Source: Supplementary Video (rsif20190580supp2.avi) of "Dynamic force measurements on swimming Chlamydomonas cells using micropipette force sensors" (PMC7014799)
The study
The authors hold single living cells of the biflagellated green alga Chlamydomonas reinhardtii (wild-type strain SAG 11-32b) by gentle suction at the tip of a thin, flexible glass micropipette. They use the pipette's deflection to measure the forces the cell makes with its flagella, in bulk liquid and near a solid wall.

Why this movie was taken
It is the original recording behind the figure panel in which flagella outlines are traced on a micrograph of a held cell. One view, greyscale transmitted-light microscopy, no fluorescent marker. The cell is partly aspirated at the pipette nozzle (right) in TAP medium; its two thin flagella face away from the pipette and are free to move. Snapshots in the figure are 1.55 ms apart; whether this is the movie's frame interval is not stated. About half of the 801 frames are duplicates. No clock or scale bar; cell bodies of this species are about 8–10 µm across.

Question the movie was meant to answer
How do the flagella and the cell body move over time while the cell is held at the nozzle?

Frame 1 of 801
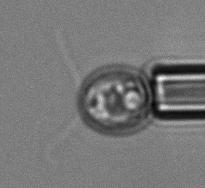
This single Chlamydomonas cell is anchored by its rear while both flagella are free to row against the surrounding medium. Each flagellum is a microtubule axoneme, which in this alga is known to be bent by ATP-driven dynein motors about 50 times a second. In the usual breaststroke, extended flagella sweep back toward the body to pull the cell forward, then return curled close to it to reduce drag. At this scale viscosity dominates, so net thrust depends on the two half-strokes having different shapes. Because suction stops the cell swimming away, the flagellar forces should instead rock the body and bend the flexible pipette, which is what the experiment reads out.

The cell looks intact, with a smooth, rounded body against the nozzle. The bright round structure near the pipette is probably the pyrenoid, the carbon-fixing compartment at the base of the cup-shaped chloroplast, which fits a cell held by its posterior end. Both flagella reach out ahead of the body and diverge, one nearly straight and the other fainter and more bent, perhaps partly out of focus. These extended shapes would suit the start of a power stroke, but one frame cannot show the direction of motion or whether the two are synchronised.

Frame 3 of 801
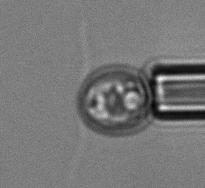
Both flagella are in the power stroke, and they are making it together. Each stays extended while it swings from pointing ahead of the cell to lying almost square to the cell's long axis, the position in which a flagellum drags most strongly on the fluid. The nearly straight one now stands out sideways from the front of the body. The fainter one has swung the same way, losing much of its earlier forward reach. This supports the earlier suggestion of an early power stroke and points to in-phase beating, though one step cannot show that it lasts.

Dynein is probably bending each axoneme mainly near its base, so the rest of the shaft pivots as a fairly stiff oar. Pushing fluid rearward should drive the cell forward, away from the nozzle. Cell and pipette do shift together by about 0.02 µm in that direction, but they also move about 0.03 µm sideways, so one step cannot show that thrust is the cause. The suction hold and pipette stiffness probably keep the recoil this small.

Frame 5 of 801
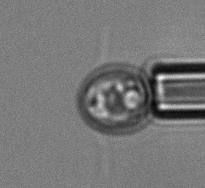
The two flagella are still driving the power stroke together, and both have now carried their outer shafts rearward past the front of the cell to its flanks. The fainter one travelled further and caught up, so the pair is almost mirror-symmetric, which strengthens the case for synchrony. Both outer shafts remain fairly straight and nearly square to the body axis, so they are still placed to push fluid backward. The segments nearest the basal bodies, hidden against the body, have probably bent back along it as dynein-driven bending moves outward.

The cell and pipette have also shifted together, about 0.15 µm sideways toward the flagellum that had been ahead. The body is unchanged in shape and keeps its place on the nozzle, so the seal is not slipping. Unequal sweeps could leave a sideways force, but this jump is several times the forward shift of the previous step, although a matched power stroke should push mainly along the cell axis. Vibration of the pipette is therefore the likelier cause.

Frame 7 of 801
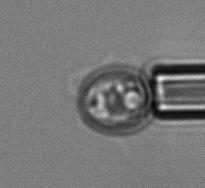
Both flagella have finished most of the power stroke, and at least one is turning into recovery. Their outer shafts, nearly square to the body a moment ago, now slant rearward. One lies close along the front shoulder of the cell, and a curved segment near its base bulges ahead of the anterior end. That shape fits the start of recovery: dyneins in the proximal axoneme have probably switched to sliding the opposite set of doublets, forming a reverse bend that will travel outward and draw the shaft forward near the body, where drag is lower. The other flagellum shows only an oblique outer shaft trailing from its flank, so its basal bend cannot be judged. Both reached the rearward position together, supporting in-phase beating.

The body and pipette moved together again, about 0.1 µm sideways toward the oblique shaft's flank, with no clear axial shift. This undoes most of the previous sideways jump, as a vibrating pipette would; nothing in the flagellar shapes calls for a lateral force that reverses so quickly.

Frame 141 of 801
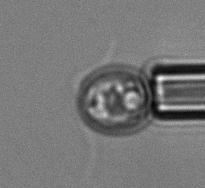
The two flagella have fallen out of step and are now locking together again: the cell is near the end of a phase slip. For about five beats after the start they rowed together. The fainter flagellum then began to beat faster and drew ahead, and by about frame 125 the pair was in antiphase, the sharper one standing square to the body while its partner was looped ahead of the cell in recovery. Over the whole interval the sharper flagellum made about 10 beats and the fainter one nearly 11. In the latest beat the sharper one sweeps rearward past its shoulder while the fainter one unfolds and stands square to the body. The fainter one looks late, but it has almost completed an extra cycle.

Such slips are known in wild-type cells, where the trans flagellum, farther from the eyespot, speeds up for a few whole beats while the cis keeps its rhythm (PMC3973360). The fainter flagellum is therefore probably the trans. The return to step probably reflects coupling through the fibres that join the flagellar bases, known to mediate synchrony in this alga (PMC11098555).

The pyrenoid and body keep their orientation at the nozzle, so uneven rowing has not turned or displaced the held cell.

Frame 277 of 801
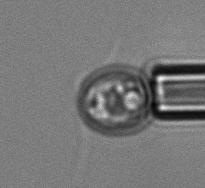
The cell has regained synchrony, lost it again, and is now completing a second phase slip. By about frame 150 the flagella were rowing in step, and they held this for roughly five beats. From about frame 235 the fainter flagellum again ran ahead, reached antiphase near frame 263, and is now about three quarters of the way through an extra cycle. This is why it seems to follow in the latest beat: the sharper flagellum sweeps back extended while its partner is still looped ahead of the cell, and the partner then unfolds to stand almost square to the body. Across the interval the sharper one made 10 beats and the fainter one nearly 11.

The same flagellum gains the cycle both times, beating up to about a fifth faster during the slip while the other keeps its pace. That fits two oscillators of different intrinsic frequency held together by basal coupling, with noise in the beat probably breaking the lock now and then. In other work the trans flagellum is the intrinsically faster one (PMC3973360), but no eyespot can be identified here to confirm which this is.

Body shape and pyrenoid position are unchanged, and the nozzle wobbles sideways by only about 0.1–0.2 µm. The seal is therefore holding, with no lasting displacement.

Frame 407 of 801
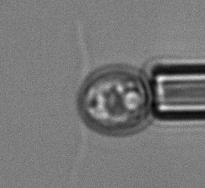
The second slip has ended and the two flagella have rowed close to in step ever since. The fainter flagellum finished its extra cycle by about frame 287, and for the eight or so beats after frame 297 the pair has stayed within about a tenth of a cycle. In the latest beat both are looped ahead of the cell in recovery together. The sharper one unfolds first, with its partner still looped, but the partner soon catches up and both reach forward as a diverging, almost mirror-symmetric pair. Both then swing to stand nearly square to the body in mid power stroke.

Basal-body coupling probably pulls the unequal oscillators together, so that small differences arising in recovery are made up by the power stroke.

The body and pyrenoid stay put, so the seal holds. Averaged over these beats, cell and pipette move together along the cell axis by about 0.02–0.03 µm per beat: toward the flagella as they sweep rearward, and back toward the pipette in recovery. This is the recoil expected from thrust followed by a weaker backward push. The sideways wobble is larger, about 0.1 µm, but it does not follow the beat, so it is probably mostly pipette vibration.

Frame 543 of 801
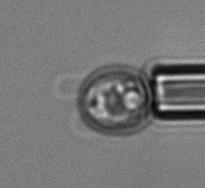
The cell has rowed for about ten beats without a slip, and both flagella are now in recovery at slightly different stages. Their phase difference has stayed within about a tenth of a cycle throughout, so the lock is firm, not merely re-formed between samples. In the latest beat they stood extended and square to the body almost together, then swept rearward. The sharper flagellum turned first, curving ahead of the front shoulder while the fainter one still trailed obliquely from its flank. Now the sharper one forms a large loop well ahead of the cell, while its partner bulges only slightly from its own shoulder. A similar difference appears in recovery in several of these beats and closes by the power stroke, so the two probably differ a little in waveform. In other wild-type cells synchrony is also tightest in the power stroke and weakest at the turn into recovery (PMC3973360).

Each loop is probably the reverse bend travelling from base toward tip, drawing the flagellum forward folded, where it drags less fluid than an extended oar would. Body, pyrenoid and nozzle are in place, so repeated strokes have neither loosened nor rotated the cell.

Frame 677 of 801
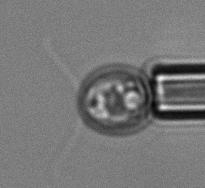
The two flagella are beating almost exactly in step, and they have done so through all of the ten or so beats since the last note, without a slip. Through the latest recovery both bulge from the front shoulders at the same stage and form matching loops ahead of the cell. Both then unfold into extended shafts that diverge forward as a nearly mirror-symmetric pair, poised for the power stroke. The small recovery lag of the fainter flagellum has closed, and in these last beats it has edged slightly ahead, by less than a tenth of a cycle.

Such small departures that come and go fit basal-body coupling that keeps drawing the pair toward in-phase beating, with noise probably supplying the wandering. The unfolding is abrupt: the loops become nearly straight shafts between neighbouring distinct images, probably as the reverse bend runs out toward the tip while the base swings forward.

The body, pyrenoid and nozzle have not drifted, so the cell remains firmly held and its beat still looks vigorous.

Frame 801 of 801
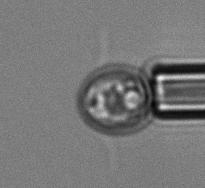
The cell ends the recording rowing in step, after slipping out of synchrony a third time. Soon after the last note the fainter flagellum sped up again, reached antiphase near frame 711, and locked back by about frame 740 with one extra cycle gained: a little over nine beats of the sharper flagellum to a little over ten of the fainter. The pair has since made four to five matched beats. In the last one both form folded loops ahead of the cell, late in recovery. The sharper flagellum straightens slightly earlier, while its fainter partner still has a hooked tip. By the time both stand square to the front of the body they match, and the fainter one now lies slightly farther back along its flank.

That the same flagellum gained the cycle in all three slips points to a lasting difference in intrinsic frequency, not symmetric noise alone. Basal coupling probably hides this difference between slips.

The body and pyrenoid have not turned or drifted, so the seal is intact. The forward-and-back recoil along the cell axis still follows the beat when averaged, at about 0.02 µm, well below the nozzle's sideways wobble.

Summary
A Chlamydomonas cell rows with two flagella, whose axonemes are known to be bent by dynein. Extended shafts push fluid rearward; folded shafts return with less drag. Suction holds the cell, so thrust loads the pipette instead of moving the cell away.

Over frames 1–7 the flagella swung from reaching forward to standing square to the body, then slanted rearward as at least one began recovery. The breaststroke was then mostly in step, but three phase slips interrupted it, at about frames 75–147, 235–285 and 683–741. Each time the fainter flagellum beat faster, passed through antiphase (near frames 125, 263 and 711), gained one full cycle and locked again. Over the movie it made about 63 beats to the sharper one's 60. Between slips the pair stayed within about a tenth of a cycle, including nearly 30 consecutive beats from frame 297 to 675. Unequal oscillators joined by basal-body coupling probably explain this.

The body and pyrenoid-like structure kept their orientation and position, so the seal held.

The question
The movie answers this well for the flagella. It shows a power stroke in frames 1–5, the turn into recovery at 7, matching loops that unfold together around 677, and three slips with relocking. Frames 141 and 277, where the sharper flagellum seems to lead, are the ends of slips in which the other has gained almost a whole cycle. The faint flagellum and hidden bases limit a full waveform.

Cell and nozzle move as one. Along the cell axis they move forward by about 0.02–0.03 µm in the power stroke and back in recovery; this is seen only after averaging many beats, and it weakens to about a third to a half when the flagella are far out of step. Sideways movement is larger, up to 0.1–0.2 µm between images, but has no detectable part at the beat frequency.

One beat spans about 6.6 distinct images. If these are 3.1 ms apart, twice the figure's interval, the rate is about 49 Hz, as expected for this alga; 1.55 ms would give about 98 Hz, which seems too fast. The true interval is not stated.

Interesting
The same flagellum gains the cycle in all three slips, running about 15–20% faster while the other keeps its pace. In other wild-type cells the trans flagellum does this, about 30% faster and with a reduced waveform (PMC3973360), so the fainter flagellum is probably the trans; I am fairly confident of the slips, less of the identity. Imaging eyespot reflectance would settle it, and a mutant with defective basal-body fibres (vfl3) could test the coupling.

The sideways wobble strengthens intermittently, for example around frames 360–400 and near 760. Flagellar imbalance is an unlikely cause: the flagella were locked at 360–400, and the wobble was weakest during the first slip. One steady component is no multiple of the beat; another lies near twice the beat frequency without a firmly fixed phase. Pipette vibration or a resonance is likelier. Recording an empty pipette or a deflagellated cell would separate these.

A dark spot near the flagellar end persists with steady brightness. It might be a contractile vacuole, a granule or the eyespot; confidence is low. Recording for a minute at varied osmolarity would reveal vacuole cycling.

